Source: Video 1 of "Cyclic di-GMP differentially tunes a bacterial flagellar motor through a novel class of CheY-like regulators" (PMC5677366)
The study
The authors study a group of CheY-like proteins, called Cle (CleA to CleE), in Caulobacter crescentus, a bacterium whose motile swarmer cells carry a single polar flagellum. They delete or mutate the genes and test swimming, chemotaxis and surface attachment.

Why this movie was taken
It is the control for a tethering assay, in which bacteria attached to a cover slip are filmed to see how the cell body moves. The strain is NA1000 ΔpilA: it lacks the major pilin, so it has no adherent pili, and all cle genes are intact. A companion movie shows the same strain with cleA also deleted. Phase contrast, 100x oil objective, no fluorescent marker; one dark cell body on grey. The methods give recording at 50 frames per second; many frames in the file are repeats, so the playback timing is unsure. No clock or scale bar is printed.

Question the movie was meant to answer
How does the body of a tethered control cell move over time, and does its direction of movement change?

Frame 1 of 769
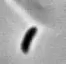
This is a single *Caulobacter* cell, a curved rod whose bend is normally set by the cytoskeletal protein crescentin. In its motile stage it carries one flagellum at one pole, turned by an ion-driven rotary motor in the envelope. From other work, clockwise rotation of its right-handed helical filament pushes the cell forward, and counterclockwise rotation pulls it backward. Phosphorylated CheY-type proteins normally bias such switching, while the related Cle proteins, which bind the second messenger c-di-GMP, are candidates for tuning the same motor. If the cell is held near the flagellar pole, motor torque should swing the body around the anchor, so the body's turning can report motor direction and reversals. Without PilA there are no pili to hold or drag the cell, and all cle genes are intact, so this is the reference behaviour.

At this moment the cell is one smoothly curved, phase-dense rod with no clear division constriction, so it is probably not in late division. The flagellum is too thin to see in phase contrast, and neither the anchored pole nor the kind of attachment (flagellum or holdfast) can be identified. One frame cannot show whether the motor is turning; the next frames must reveal which pole stays fixed and which way the other sweeps.

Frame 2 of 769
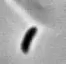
The cell did not visibly move over this interval: both poles, the bend of the rod and its angle to the surroundings are the same as before. This is not evidence that the flagellar motor has stopped, because the file contains many repeated frames and this is probably a second copy of the same instant.

If it were a real new exposure at 50 frames per second, only 20 ms would have passed. Tethered bodies of other bacteria such as *E. coli* commonly turn at several revolutions per second, so a freely spinning cell at that rate would swing tens of degrees in that time. A real lack of movement would therefore suggest a paused motor, a body held against the glass, or a tether that does not transmit torque. This pair cannot separate those possibilities, and the anchored pole and direction of rotation remain unknown.

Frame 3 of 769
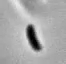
The cell body has swung around a point near one end, as expected if a working flagellar motor is transmitting torque through a tether. The rod turned by a net of about 40° counterclockwise in this view. Its convex side gives the sense of turn, because a shorter clockwise swing (about 140°) would have put that bend on the opposite side. A nearly full clockwise turn between frames remains possible.

The lower pole moved more than twice as far as the upper one, so the anchor probably lies nearer the upper pole, although that pole also shifted. If this step were 20 ms, the rate would be 5 to 6 turns per second, plausible for a motor-driven body and more than Brownian turning would usually give, but the timing is unsure.

The movement favours the earlier idea that frame 2 was a repeat. Body direction cannot yet be converted to motor direction, since the viewing side and attachment are unknown, and no reversal has been seen.

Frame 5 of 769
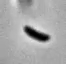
The cell keeps turning in the same sense, which suggests steady torque from its flagellar motor, with no reversal yet. The rod swung roughly another 45 to 50° counterclockwise in this view, with its convex side still leading consistently, making about 90° over two swings. The whole turn came at the first new frame and the next looks nearly unchanged, so that pause is probably a repeated image, not a motor stop. Two similar steps in one direction fit motor drive better than Brownian jitter, although a nearly full clockwise turn per step is still not excluded.

The lower pole again travelled over twice as far as the upper one. The estimated pivot lies inside the body outline, roughly a quarter of its length from the upper pole, rather than at its tip. A tilted cell, an off-centre polar attachment, or a flexible hook and filament that lets the anchored pole wobble could each explain this.

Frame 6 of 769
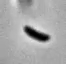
The cell shows no visible movement over this interval: both poles, the bend and the body angle are unchanged, so there is no new evidence of turning, stopping or reversal. A motor pause is a weak explanation, because even a stalled body on a flexible hook or filament would usually jitter slightly by Brownian motion, and here the fine background texture is unchanged too. This is probably another copy of the same instant.

The pose has now been held for about three frames, whereas the one before it seems to have lasted only one, so copies appear to be unevenly distributed. The two swings were nevertheless similar in size, which would fit a motor turning steadily between evenly spaced exposures, though two steps are few. Turning speed and pause length therefore cannot be read from the frame count; only the order of distinct poses is useful for detecting a reversal.

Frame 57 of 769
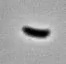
The tethered cell still turns in the same sense as at the start, so its flagellar motor is probably still driving the body. Early in this interval another motile cell swam in, overlapped the tethered body lengthwise and left past its free pole. Turning was slow over that contact, only about 100° in three new images, probably because the two bodies dragged on each other. It then rose to about 60 to 95° per image, above the 40 to 50° seen before the contact. Lower drag near the glass or a higher motor speed could explain that rise; this movie cannot tell them apart.

After the swimmer left, every one of about 22 swings was counterclockwise in this view, roughly four and a half turns with no switch in direction. If each new image is 20 ms, the body turns at about 11 revolutions per second, plausible for a tethered motor.

The pivot stayed about a quarter of the body length from the less mobile pole, so the attachment survived a direct collision. The cell's length and bend are unchanged.

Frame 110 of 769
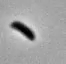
The tethered cell turns steadily in its original sense, so its motor is probably still delivering torque and the attachment has held. Every one of about 26 successive swings was counterclockwise in this view, a little over five full turns, with no switch in direction. If each new image is 20 ms, that is close to 10 revolutions per second. Single swings range from about 57 to 102°, but their typical size, near 72°, is no larger than in the previous interval, so the motor is not speeding up further.

Midway, two joined cells swam past very close to the tethered body; they are probably one predivisional cell, whose new-pole flagellum can already work before separation. The tethered cell kept its rate and direction, so this near pass neither stalled nor switched its motor.

One pole still travelled about 2.5 times as far as the other, around a point roughly a quarter of the way along the body. That recurring geometry fits a lasting off-centre or flexible tether better than a cell drifting freely.

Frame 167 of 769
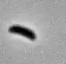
The tethered cell reversed its direction of turning and then switched back, most likely because its flagellar motor switched. Soon after the previous pose, seven successive swings went clockwise in this view, about 77 to 160° each and 2.3 turns in all, before counterclockwise turning resumed. If each new image is 20 ms, the reversal lasted about 140 ms. The first swing on return was only about 40°, as expected if the body turned both ways within that image interval. Extremely fast counterclockwise turning would not explain such a small step.

The body's posture changed as well. During the reversal its bend looked about a third flatter and the pivot moved to the other side of the long axis; both recovered when the old direction returned. Reversed torque probably rolled or tilted the body on a flexible hook or tether.

Clockwise turning was faster, about 120° per swing against 70°. In Caulobacter the motor turns clockwise by default and a CheY protein reverses it (PMC7534056), but the viewing side is unknown, so this brief state cannot yet be matched to a motor direction. The last three swings, about 80°, 70° and 70°, are counterclockwise again, and the pivot has held.

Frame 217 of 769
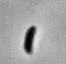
The tethered cell kept to its usual direction throughout this interval, so its flagellar motor probably delivered torque without a switch. All of about 25 successive swings were counterclockwise in this view, a little over five turns, ending with swings of about 70° and 95°. The typical swing, near 70°, is the same as before, so the recent reversal left no lasting slowing that would suggest rising drag or loss of motor drive. Single swings varied between about 55 and 110°.

The anchor has also stayed put. Just before the last swing, the cell passed through almost the same orientation as in the previous note and lay in nearly the same place, so the tether has neither slid nor loosened measurably. One pole still travels about 2.7 times as far as the other. A blurred body nearby, probably another cell, came and went without visibly disturbing this turning.

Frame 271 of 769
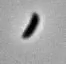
The tethered cell reversed again, briefly, so its flagellar motor most likely switched and switched back. About a third of the way through this interval the body made five clockwise swings in this view, roughly 40 to 150° each and about 1.3 turns in all, then resumed counterclockwise turning. At 20 ms per new image this would be about 100 ms. The same posture change came with it: the bend looked about half as strong and the pivot lay on the other side of the long axis, then both returned. That makes a real change in torque direction more likely than a sampling effect.

A swimming cell then ran into the tethered body and overlapped it. Counterclockwise turning carried on at its usual rate through the contact, about 190° in two images, so this encounter neither stalled nor switched the motor. The final swings, about 70°, 65° and 100°, are counterclockwise.

The pivot is still about a quarter of the way along the body, so the tether survived both events. The cell spends most of its time turning one way, with short excursions the other way.

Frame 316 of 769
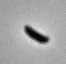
A third short reversal came at the start of this interval, again most likely a switch of the flagellar motor. After two counterclockwise swings, the body made six clockwise ones in this view, about 1.7 turns in all, then returned to its usual direction. At 20 ms per new image this would be about 120 ms. The largest clockwise swing, about 190°, is too big for its direction to be certain alone, but its neighbours are clearly clockwise. The last was only about 27°, as expected when the motor switches back within one image interval. The bend again looked much flatter and the pivot shifted across the long axis until the old direction resumed.

The remaining swings are all counterclockwise, ending with about 95°, 70° and 65°. Their usual size is near 70°, so repeated switching has not weakened the drive.

The pivot has not measurably moved along the body, and the tether has survived repeated torque reversals. Clockwise spells remain short beside the counterclockwise stretches, so the motor is strongly biased rather than one-way.

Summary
The flagellar motor most likely powered this tethered *Caulobacter* cell throughout all 769 frames. With pili absent, motor torque acting through a surface attachment swings the body. The motor turns clockwise by default, a phosphorylated CheY protein reverses it, and c-di-GMP-bound Cle proteins bind the same switch and prepare the motor for surface attachment (PMC7534056).

The body turned counterclockwise in this view for about 89% of the swings that could be followed, roughly 64 turns, usually 45 to 100° per new image. Five clockwise spells interrupted it, about 12 turns in all, at frames 119–133, 235–245, 275–287, 499–509 and 527–565. If each new image is 20 ms, the typical rates are about 9 turns per second counterclockwise and 14 clockwise, and the clockwise spells last 100–140 ms, except the last at about 380 ms. That timing is assumed. The pivot stayed a quarter of the way along the body, so the tether held through all reversals and several collisions with swimming cells.

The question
The control body spins around a lasting off-centre pivot and does change direction: five times it reversed and returned. The reversals are well supported. Turning passed through very small swings (about 15 to 40°) at many of the switches, which fits a change of sign and not a sudden speed-up. The body also took a different posture in each clockwise spell, with a flatter bend and the pivot on the other side of its long axis. Two full turns per image or a mirrored view could still mislead about the absolute direction, and the viewing side is unknown, so body direction cannot be converted to motor direction.

The companion cell without *cleA*, followed in the same way, switched far more often and was clockwise for about 38% of its swings, against 11% here. That would fit a role for CleA in switching or bias, but one cell of each strain cannot show it.

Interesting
1. Clockwise turning was faster than counterclockwise, about 105° against 68° per new image, and came with a different posture. The motor may make more torque in one direction, or the new posture may have less drag. I am confident of the difference but not its cause. High-speed filming of many cells from a known side, with beads on flagellar stubs to fix the load, would separate them.

2. The counterclockwise rate drifted down from about 70° per image near frame 300 to about 50° near frames 400–480, and was back near 73° just after the longest clockwise spell. Stators (the motor's torque-generating units) may have been lost and regained, or the body may have sat closer to the glass. Confidence in the drift is fair, in any link to the reversal low. Labelled stators and timestamped recordings would test it.

3. The pivot lies inside the body outline, not at a pole tip. I am fairly confident of the geometry but not of its cause: tilt, an off-centre attachment or a flexible hook and filament. Labelling the flagellum and holdfast, imaging in three dimensions and comparing a holdfast-deficient strain would show which structure holds the cell, and a paralysed-motor mutant would confirm that the motor drives the turning.

